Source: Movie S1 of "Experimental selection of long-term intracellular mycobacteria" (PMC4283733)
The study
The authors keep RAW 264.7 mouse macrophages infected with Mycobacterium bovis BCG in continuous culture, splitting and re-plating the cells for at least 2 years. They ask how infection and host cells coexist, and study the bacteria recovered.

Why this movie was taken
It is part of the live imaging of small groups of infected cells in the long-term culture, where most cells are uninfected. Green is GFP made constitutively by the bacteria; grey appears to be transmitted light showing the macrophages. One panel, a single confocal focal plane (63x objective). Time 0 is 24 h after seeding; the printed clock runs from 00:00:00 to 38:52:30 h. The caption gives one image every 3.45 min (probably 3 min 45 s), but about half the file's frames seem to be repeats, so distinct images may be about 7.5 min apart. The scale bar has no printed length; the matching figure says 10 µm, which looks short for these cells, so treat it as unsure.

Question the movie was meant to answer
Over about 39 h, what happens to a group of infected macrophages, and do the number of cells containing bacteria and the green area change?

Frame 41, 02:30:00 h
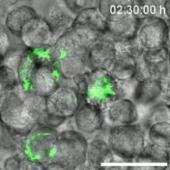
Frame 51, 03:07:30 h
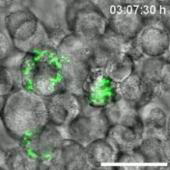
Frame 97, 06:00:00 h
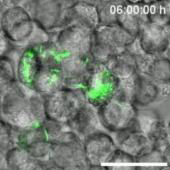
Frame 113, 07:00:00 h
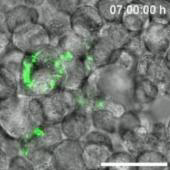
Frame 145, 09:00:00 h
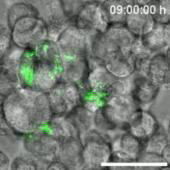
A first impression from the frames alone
BCG lie outside the dying central host in a thin streak before it lyses. A thin GFP streak and granules touch the central cell's side at 05:30, 06:00 and 06:37. Its rough body and compact bacterial mass are still present, and the balloon appears only by 07:00. Transfer may therefore begin before lysis, by expulsion, through a leaky bleb, or along a thin process or tunnelling nanotube. ESX-1-deficient BCG is not expected to leave its vacuole efficiently, so export before lysis would be notable. The streak could also be a process of the upper host or of an unseen infected cell crossing the plane.

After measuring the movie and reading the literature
Bacteria beside dying cell prove no early exit
A thin line of glowing bacteria does touch one dying macrophage before it bursts, but the same gap already held bacteria within the first hour, before that cell began to die, so this single event does not show that bacteria left early.

The movie alone cannot say where the streak's bacteria came from. That needs a membrane label, a z-stack, a leakage dye or marked bacteria, and none is present. What follows concerns one dying cell.

The streak is real. From frame 77 to 107 the gap left of the central macrophage holds GFP in 16 of 16 kept frames, against a clean control region. The bacterial mass stays compact to frame 107, then collapses by frame 111 beside a balloon. Bacteria therefore lie outside the main body before visible lysis.

Two earlier facts weaken export as the reason. First, within about 15 minutes of the start a separate green object sits in the same gap. It is detected in 8 of 11 early frames, its centroid outside the host's measured edge in 8 of 8, with peak summed signal like the later streak's (3,287 against 3,199). The host was still smooth. The reader named bacteria already present at time 0 as a refutation; this nearly meets it, but frame 1 is empty and the object is lost in frames 47-75, so continuity is inferred. Second, the host rounded, blebbed and condensed between about 01:15 and 02:15, over 2.5 h before the streak. "Before lysis" here means hours into dying.

Several results go against my preferred reading. At low threshold the streak joins the central mass in 14 of 16 frames and the upper host in none, so I withdraw a process of the upper host as specially favoured. Fig. 2A counts three infected cells at 0 h 15 min, with none separate in the gap. On the other side, GFP also appears beside the upper host, which survives (16 of 16 late frames, 0 of 11 early), so GFP next to a host is no sign that it is dying.

Movie S2, by eye, has two dying hosts with streaks beside them before collapse; in one, the adjoining cell held green well before. Movie S3 shows division, not this.

I put bacteria already in a neighbour at about 50%, shedding or early uptake from the dying host at 35%, overlap or blur alone at 10%, and export from an intact host at 5%. The two leading readings both fit the paper's route, death without detachment then efferocytosis, also known for M. tuberculosis (PMC5319838). Only the timing of one streak remains unreported, and its cause is untested.

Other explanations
A. Bacteria shed from, or pulled off, the already dying host by neighbours before final collapse - early efferocytosis (about 35%; raised after). For: streak joins the central mass in 14 of 16 frames at low threshold; gap empty just before; host blebbing for hours; in Movie S2 the red cell shows yellow spots while the loaded rough cell is still compact, though other sources are near. Against: central signal does not fall as the streak grows (38,050 at frame 77, 43,911 at 107), weak because of focus and growth; early GFP needs another source.
B. Export from a membrane-intact host by ejection, bleb or nanotube (about 5%). For: mass still compact. Against: host visibly dying over 2.5 h earlier; no actin, nanotube or membrane evidence. Supernatants without colonies and no gentamicin effect argue against many free bacteria, not against direct transfer.
C. Overlap, focus or chroma smear alone (about 10%). For: single plane, chroma blocks, and the join to the mass falls to 2 of 16 frames at the highest threshold. Against: 16 of 16 frames with real GFP and a clean control.

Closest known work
PMC4283733 (source, opened in passages): nearest. Same movie, same route: death without detachment, then uptake by neighbours. Not reported: when the first bacteria appear beside the host relative to collapse.
PMC5319838 (opened in passages): time-lapse of M. tuberculosis in human macrophages; clumps grow in dead cells that other macrophages take up. Same sequence; virulent strain, primary cells, no thin streak in the passages read.
Left as new: only the timing of a streak about 2 h before one collapse, of unknown origin.
PMC5485076 (search abstract only): nanotubes pass eat-me signals from apoptotic PC12 cells; no bacteria.
PMC524251, PMC4509513 (search abstracts only): RD1/ESX-1 and uptake of dying macrophages in zebrafish.
Ejectosome and BCG-on-nanotube reports are leads from memory; my searches did not return them, and the one id tried was not in the collection.

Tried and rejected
Noise as sole cause: rejected by the control ROI. Stage drift: too small. My own earlier claim that the streak runs as a chain from the upper host: came out against, 0 of 16 frames connected, so withdrawn. Loss of central signal as the streak grows: not found, weak test, though the same measure detects the collapse. Direction of growth from either end: no travelling front, undecided. Tracking the early object into the streak: failed, lost in frames 47-75. Automatic ring count around Movie S2's red cell: the mask jumped between places and missed the yellow bacteria, so discarded.

